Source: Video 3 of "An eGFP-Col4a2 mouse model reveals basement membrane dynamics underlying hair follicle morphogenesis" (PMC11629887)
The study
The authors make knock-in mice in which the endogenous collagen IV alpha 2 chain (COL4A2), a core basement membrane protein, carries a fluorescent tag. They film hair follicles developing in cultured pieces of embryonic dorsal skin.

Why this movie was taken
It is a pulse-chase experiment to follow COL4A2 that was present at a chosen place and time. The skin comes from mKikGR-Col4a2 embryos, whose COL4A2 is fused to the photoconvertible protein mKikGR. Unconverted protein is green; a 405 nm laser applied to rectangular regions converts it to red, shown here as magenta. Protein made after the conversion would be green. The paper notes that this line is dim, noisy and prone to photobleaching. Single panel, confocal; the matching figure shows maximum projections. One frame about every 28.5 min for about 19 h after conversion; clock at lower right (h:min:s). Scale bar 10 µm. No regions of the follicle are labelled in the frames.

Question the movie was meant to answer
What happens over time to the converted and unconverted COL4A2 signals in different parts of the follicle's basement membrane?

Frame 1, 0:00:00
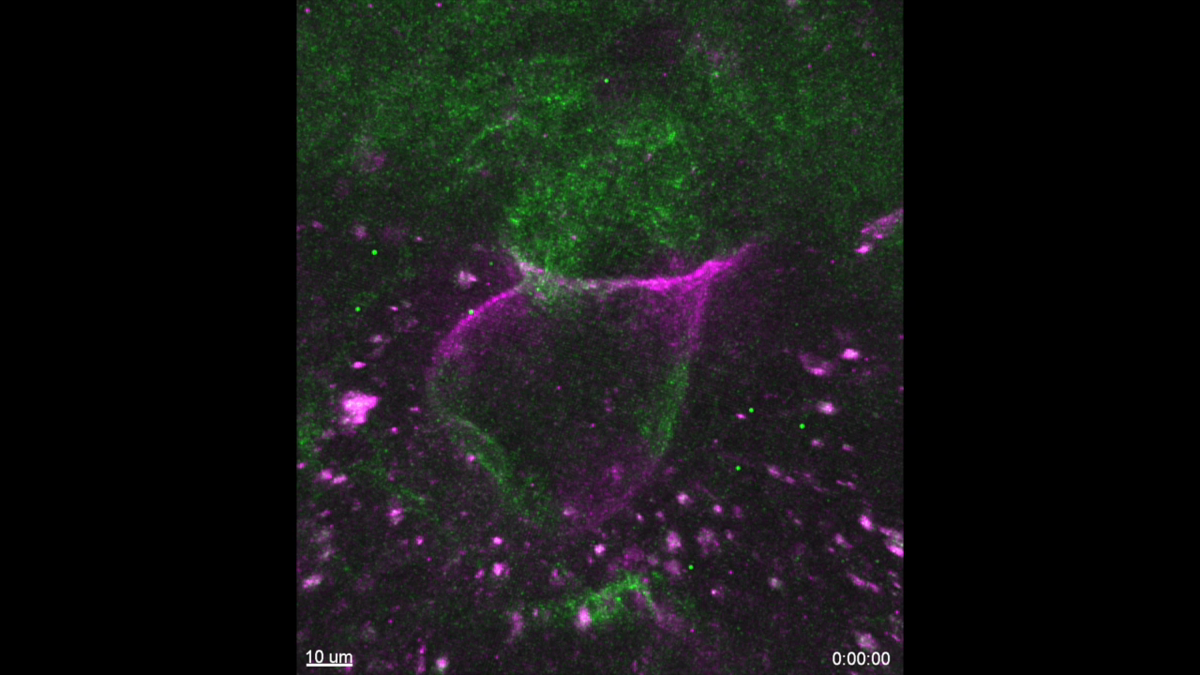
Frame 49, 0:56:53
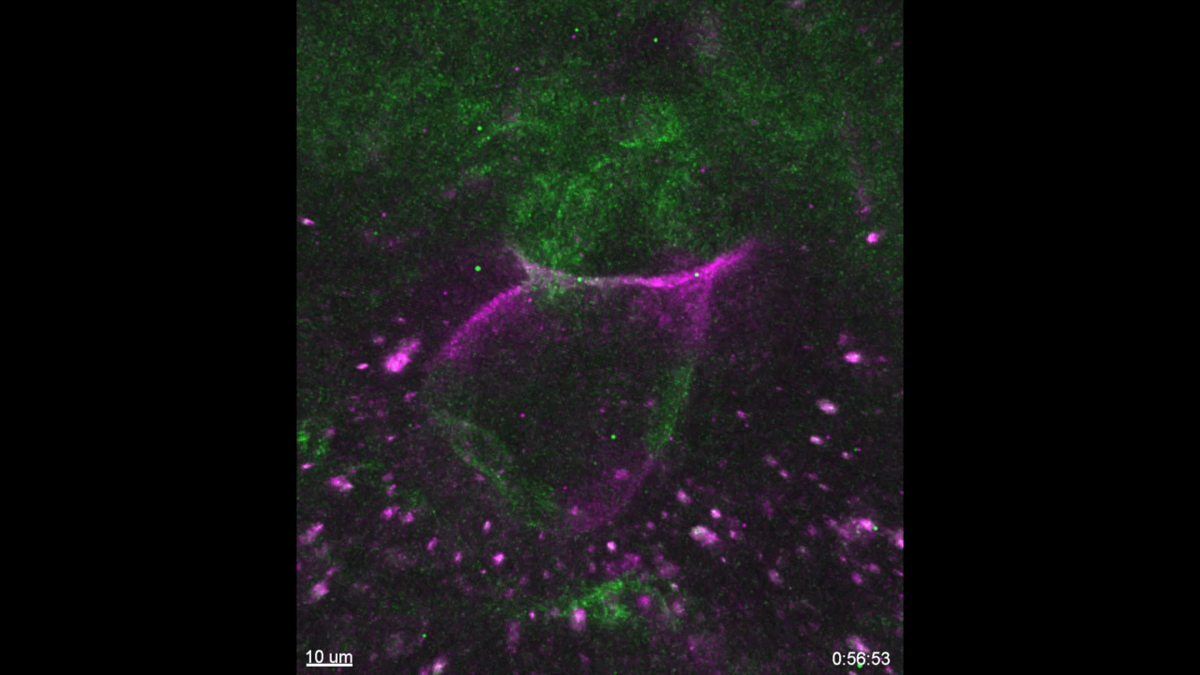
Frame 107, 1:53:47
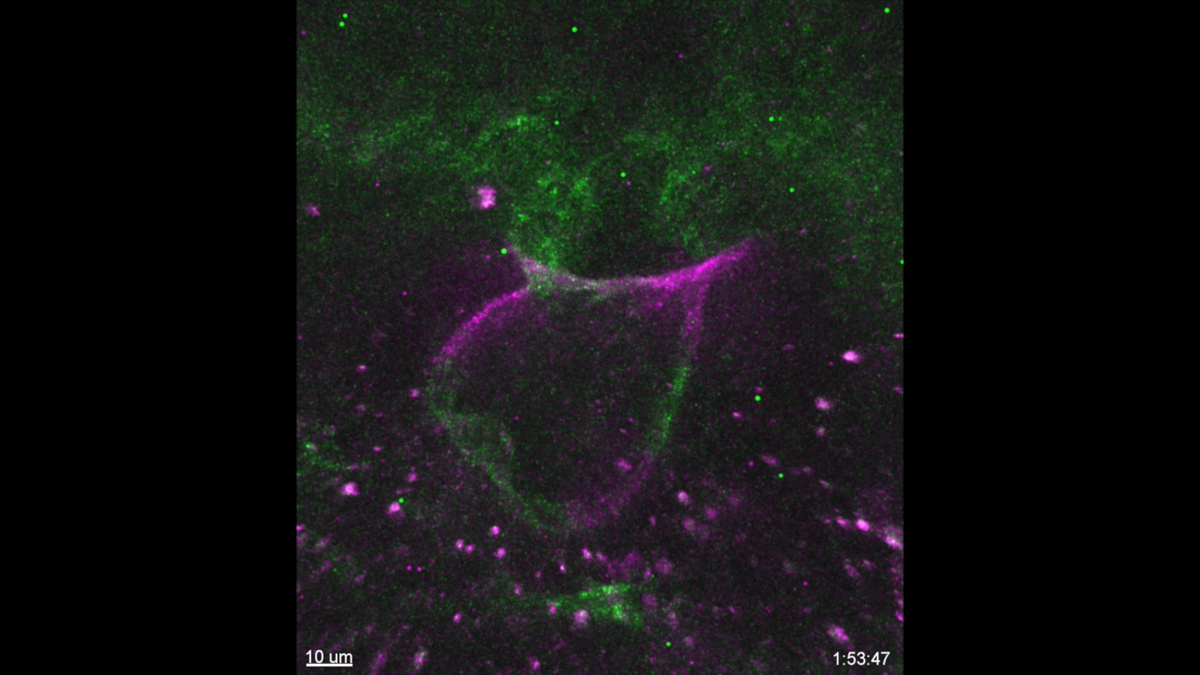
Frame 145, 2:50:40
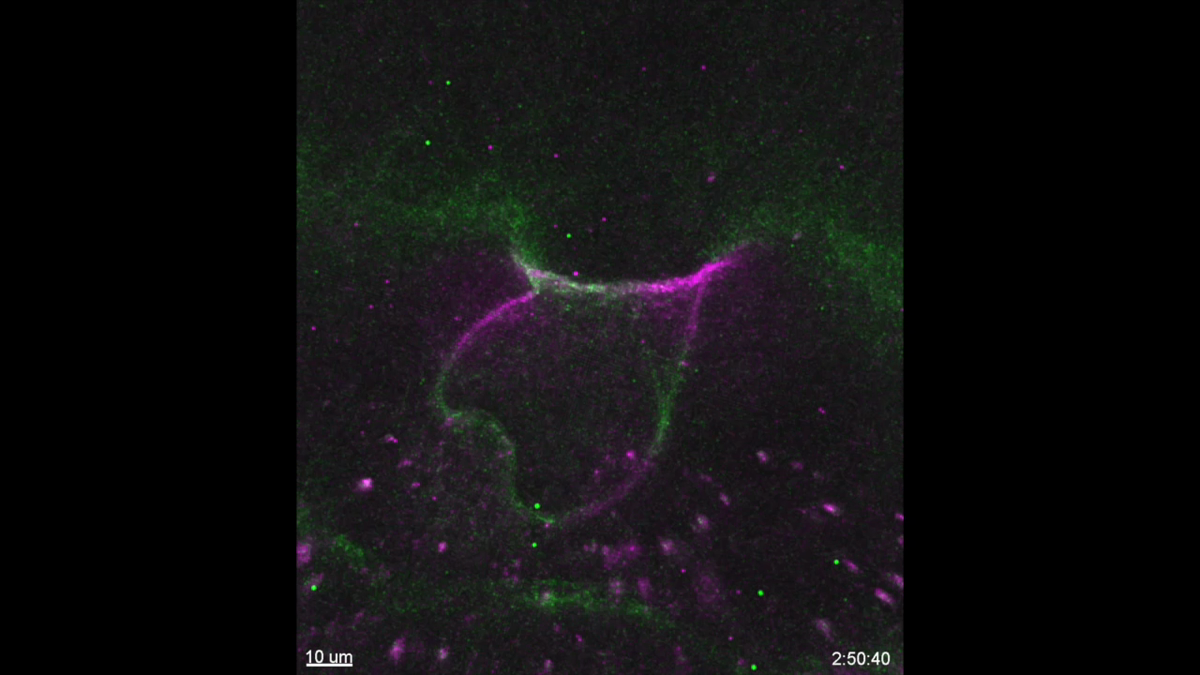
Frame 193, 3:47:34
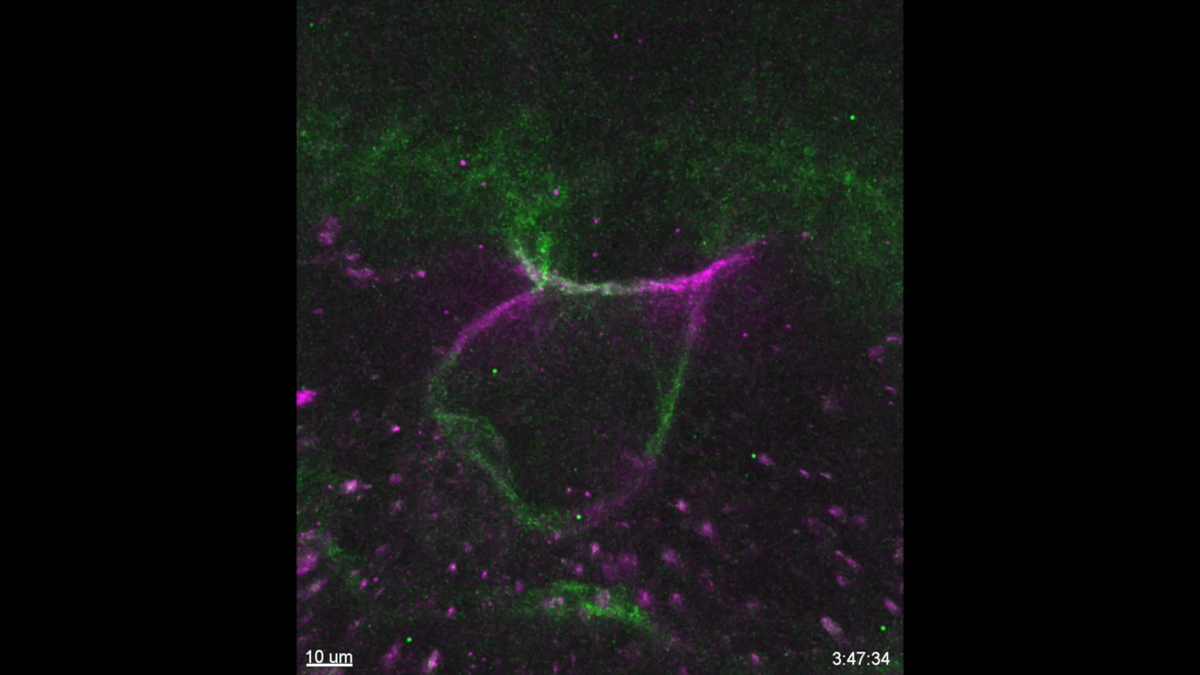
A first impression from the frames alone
Border between mixed and converted COL4A2 advances along the neck instead of staying fixed. Seen: at 0:00 strongly converted COL4A2 begins near the middle of the neck line. The transition lies farther toward the far junction at 3:47, 8:03, 11:22 and 15:38. By 17:04–18:57 the predominantly converted part lies at or just beyond that junction, on the interfollicular side. By eye the shift is about 15–20 µm, more than the junction's own drift. Notes 1–12 stress that borders hold, and note 12 says the neck's middle is not clearly spreading. In sequence, this one border does move, while the border beside the pocket barely moves. Inference: new collagen may be added as a front running from one side of the neck, or the old sheet may be slipping out of the neck into interfollicular membrane. A graded initial conversion plus uniform addition could also look like a moving border.

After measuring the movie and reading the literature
Moving collagen colour border is mostly apparent
In one filmed mouse hair follicle, the border between magenta (old) and green basement membrane collagen seems to travel along the neck, but about half of this is the whole neck line drifting and the rest is a blurred starting border changing colour as magenta fades and green brightens in place.

What this file cannot settle comes first: there are no z-planes and no second mKikGR movie, and measured from one landmark the collagen does move.

In one follicle, the border between mixed and strongly red collagen IV travels along the neck toward the far junction. This is real in the image: 18.1 µm in 15.5 h.

About 8 µm of it is shared movement. The near junction moves 7.8 µm, and patch tracking shows both ends of the neck drifting the same way. The other 10-11 µm is a change of colour ratio. A ratio can move without material moving, and the start was graded: red fraction about 0.7 in the left and middle neck, 0.95 on the right. I therefore followed the green edge alone. It moves 0.9 µm (-0.3 to 2.0) relative to the near junction, and the same measurement recovered synthetic moves of 3-13 µm. A front of new collagen should have carried this edge along. At fixed positions red falls to 17-29% everywhere, while green rises three- to four-fold across the neck and little at the junction. Rescaling the starting profiles in place predicts the colour border within 1-3 µm.

Two comparisons agree. The almost fully converted left stalk fades evenly, with a lower border fixed after 3.8 h. In Fig. S5 replicate 3, the other follicle with a border on its neck line, the border stays near mid-neck to 10 h, by eye.

Three results go against a purely fixed reading. From the far wall's insertion, the green edge moves 7.0 µm and the neck span shrinks 6.2 µm. Red profiles matched to the first 1.4 h prefer a slide over 3 µm at 29 of 35 times; with a 2.4-4.3 h reference it is 0 of 29 at bleed 0-0.1 and 2 of 29 at 0.2. The simple green model fits roughly. My tissue frame follows the neck pattern, so it would miss a slip of the whole sheet past the wall. Such a slip of a few µm stays open; a tilting rim in a maximum projection would look the same.

So the reader's third alternative, graded conversion plus in-place addition, is supported; the front is not; slipping is possible only as a smaller part. Cause is untested: bleaching and turnover are not separated, and unconverted membrane also brightened.

The paper shows this follicle in Fig. 3D without marking a border, and reports that recovery does not come from edges. Another mouse line found collagen IV nearly immobile at the follicle rim over minutes.

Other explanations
1. A front of new collagen running along the neck, about 5%. For: the colour border moves 10-11 µm relative to neck and near junction. Against: the green edge stays within about 1 µm.
2. The neck sheet, with its collagen, slipping a few µm past the far wall into interfollicular membrane, about 20% as a real minor part. For: 7.0 µm green-edge shift from the far insertion and 6.2 µm shorter neck span; the red outer edge is 4-8 µm beyond the insertion in the first 10 h and 11-14 µm at 13-17 h. My tissue frame follows the neck pattern itself, so it cannot see a slip of the whole sheet. Against: it cannot supply the extra 10 µm; the insertion is noisy (8.1 µm again at 19 h, where the red trace failed); a tilting rim in a maximum projection gives the same parallax.
3. Drift alone, about 1%: leaves 10-11 µm unexplained.
4. Changing overlap of near and far rims in the projection: possible contributor; paired strands are visible at the left neck late on, and no z-planes are available.

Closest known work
Nearest: PMC11629887 (source, passages opened). Same follicle; reports in-place, even replacement and slow junction turnover (5.7% FRAP recovery). It does not discuss the neck border. What is left as new is only the measurement that the border's motion is mostly apparent.
PMC10557719 (passages opened): mTurquoise2-Col4a1 skin; FRAP at the E15.5 follicle rim shows minimal mobility. Same structure; differs in lasting 10 min and using no photoconversion.
PMC5061546 (passages opened): C. elegans; photoconverted laminin::Dendra edges show real basement membrane sliding. Same test logic; differs in organism, protein and outcome.
PMC7332994: search listing only, Drosophila embryonic matrix turnover.

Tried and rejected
The far insertion as sole registration landmark: noisy, failed in places, though its result is reported because it goes against a fixed reading. Tracking of the right stalk alone was poor (match 0.66). Bleed slopes from unconverted structures were unstable, so bleed was varied 0-0.2. The 0 h red profile as reference: it gives an apparent slide that vanishes or shrinks to 1-3 µm with later references, so the early frames, with diffuse red around the line, are suspect. Red half-maximum edges are unreliable late. One landmark script crashed, replaced by a check.

